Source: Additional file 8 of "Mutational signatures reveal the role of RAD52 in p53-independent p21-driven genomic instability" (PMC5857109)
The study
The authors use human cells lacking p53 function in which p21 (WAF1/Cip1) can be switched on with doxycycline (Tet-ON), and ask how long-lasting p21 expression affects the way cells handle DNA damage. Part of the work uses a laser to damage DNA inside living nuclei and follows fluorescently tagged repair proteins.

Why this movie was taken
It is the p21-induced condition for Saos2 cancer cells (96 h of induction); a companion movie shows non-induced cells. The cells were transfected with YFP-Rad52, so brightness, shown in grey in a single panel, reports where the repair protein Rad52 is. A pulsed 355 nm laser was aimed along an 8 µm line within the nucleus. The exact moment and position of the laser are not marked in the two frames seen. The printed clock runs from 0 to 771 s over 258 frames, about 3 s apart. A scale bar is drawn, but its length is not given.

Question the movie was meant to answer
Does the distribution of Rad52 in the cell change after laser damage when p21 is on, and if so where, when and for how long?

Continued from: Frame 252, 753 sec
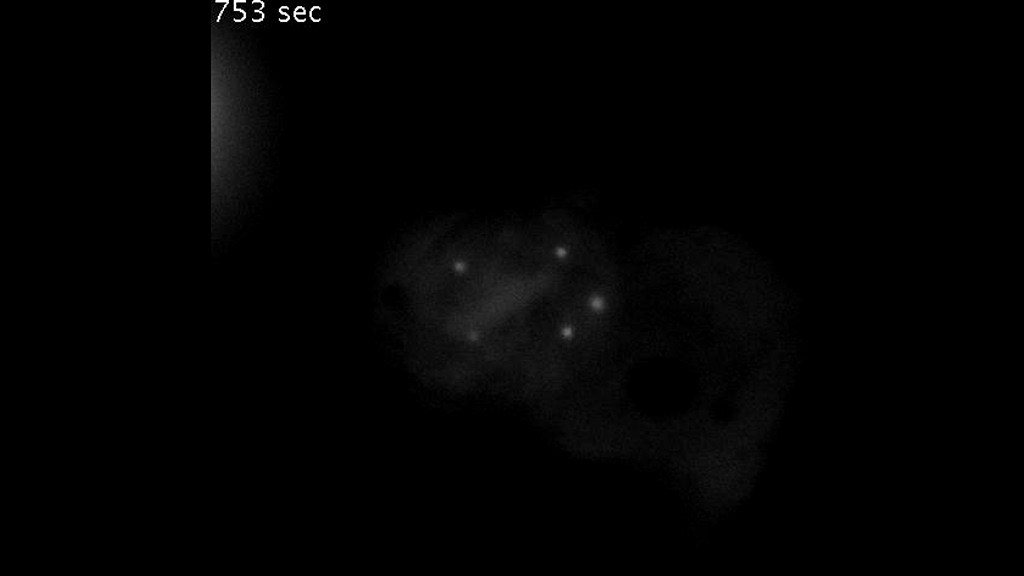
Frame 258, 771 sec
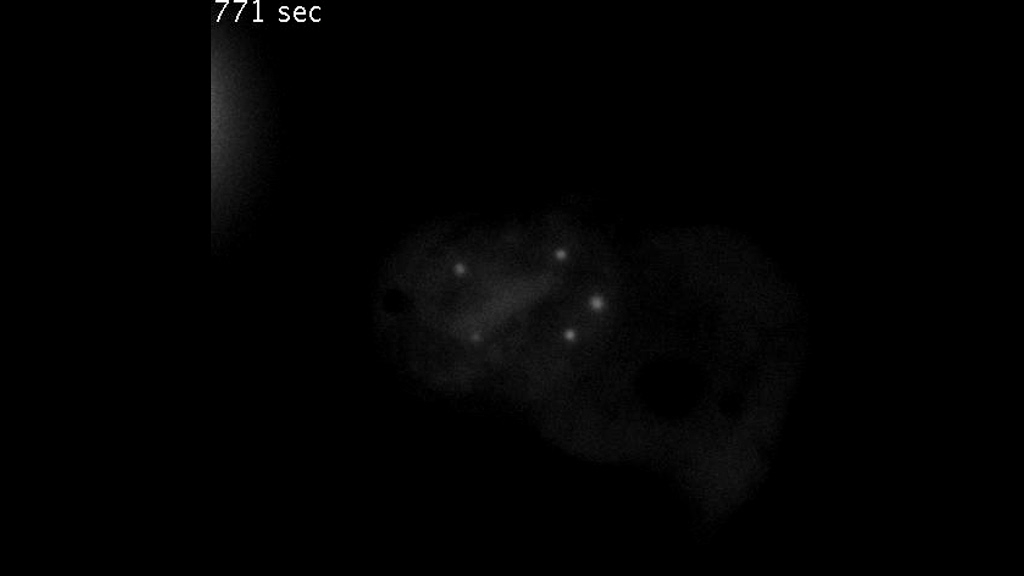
The cell ends the movie still holding a weak band of Rad52 on its damaged chromatin, more than 12 minutes after the laser. Over these last 18 s the track and all five foci show no clear change in brightness. A small bound fraction therefore outlasts the early wave, probably on lesions that remain unrepaired or are still being processed, though Rad52 alone cannot show which.

The large void in the cytoplasm shifts slightly away from the nucleus while the foci move much less. This fits a separate vacuole in a cell body that is still changing shape, so thickness changes remain an alternative to leakage for part of the cytoplasmic signal.

In this p21-induced cell, Rad52 binds within 3 to 6 s, peaks about a minute after damage, and drains from the track mainly over the next four minutes without forming a series of new foci along it. After that the track fades in step with the nuclear pool, so that loss complicates how long binding really lasts, and p21's contribution requires comparison with non-induced cells.

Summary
Rad52 is a ring-forming protein that binds single-stranded DNA and helps repair breaks. At the start, this p21-induced cell holds it in the nucleus, mostly as a diffuse pool plus five foci, probably at pre-existing damage. The laser strikes between 27 and 30 s and bleaches a band that mobile Rad52 largely refills by 33 s. A faint line of retained Rad52 already shows at 33 s and is clear by 36 s. The track is brightest at about 78–93 s while the nucleoplasm dims and the foci do not, so the diffuse pool supplies it. It also widens, probably partly through chromatin decompaction. Its total Rad52 holds until about 120 s, then falls to under half by 258 s. After about 300 s, track and nucleoplasm fade nearly in step, and a weak band remains at 771 s. Four foci persist throughout; a small one, probably the bleached fifth, stands out at the track's edge from about two minutes. Meanwhile the nucleus deforms and its diffuse signal falls, while faint signal fills the cytoplasm. This probably reflects leakage, though changing cell thickness could contribute.

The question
Yes: Rad52's distribution changes after damage in this p21-induced cell. It accumulates along the laser line within 3–6 s, peaks about a minute after the laser, and declines over minutes. Weak enrichment lasts at least 12 minutes, to the end of the movie. Frames at 0–27 s give the baseline, 30 s the hit, 33–93 s loading, 120–300 s the main release, and later frames a remnant that tracks the shrinking pool. The movie answers where and when clearly, but duration only partly, because nuclear loss of Rad52 and some bleaching complicate the fade. It cannot show that p21 causes this response: a line of Rad52 also forms in the paper's non-induced Saos2 movie, whose early frames are too saturated for a fair comparison, so many cells are needed.

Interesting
1. Rad52 binds within seconds, probably before extensive resection. Poly(ADP-ribose), DNA:RNA hybrids or laser-made single strands could recruit it. The timing is clear, the mechanism is a guess. PARP inhibition, RNase H1 expression, resection inhibitors and Rad52 DNA-binding mutants would test it.

2. The nucleus furrows and loses diffuse Rad52 as signal appears in the cytoplasm around vacuole-like voids. This could mean envelope rupture, impaired retention or laser injury. I am fairly confident of some redistribution, not of its cause or size: the visible cytoplasmic gain is far smaller than the nuclear loss, so the rest is too dim to see, out of focus, bleached or lost. An NLS-tagged reporter, a cGAS rupture sensor, a volume dye and unirradiated p21-induced cells would separate these.

3. The older foci keep most of their Rad52 while the track loses most of its own, and no series of foci forms along the track. The two assemblies probably bind or exchange Rad52 differently; I am fairly sure, because the foci's own signal falls by only about a fifth after the laser while the track's falls more than fivefold from its peak. FRAP of each, with co-imaged RPA and Rad51 and longer recording, would test this.

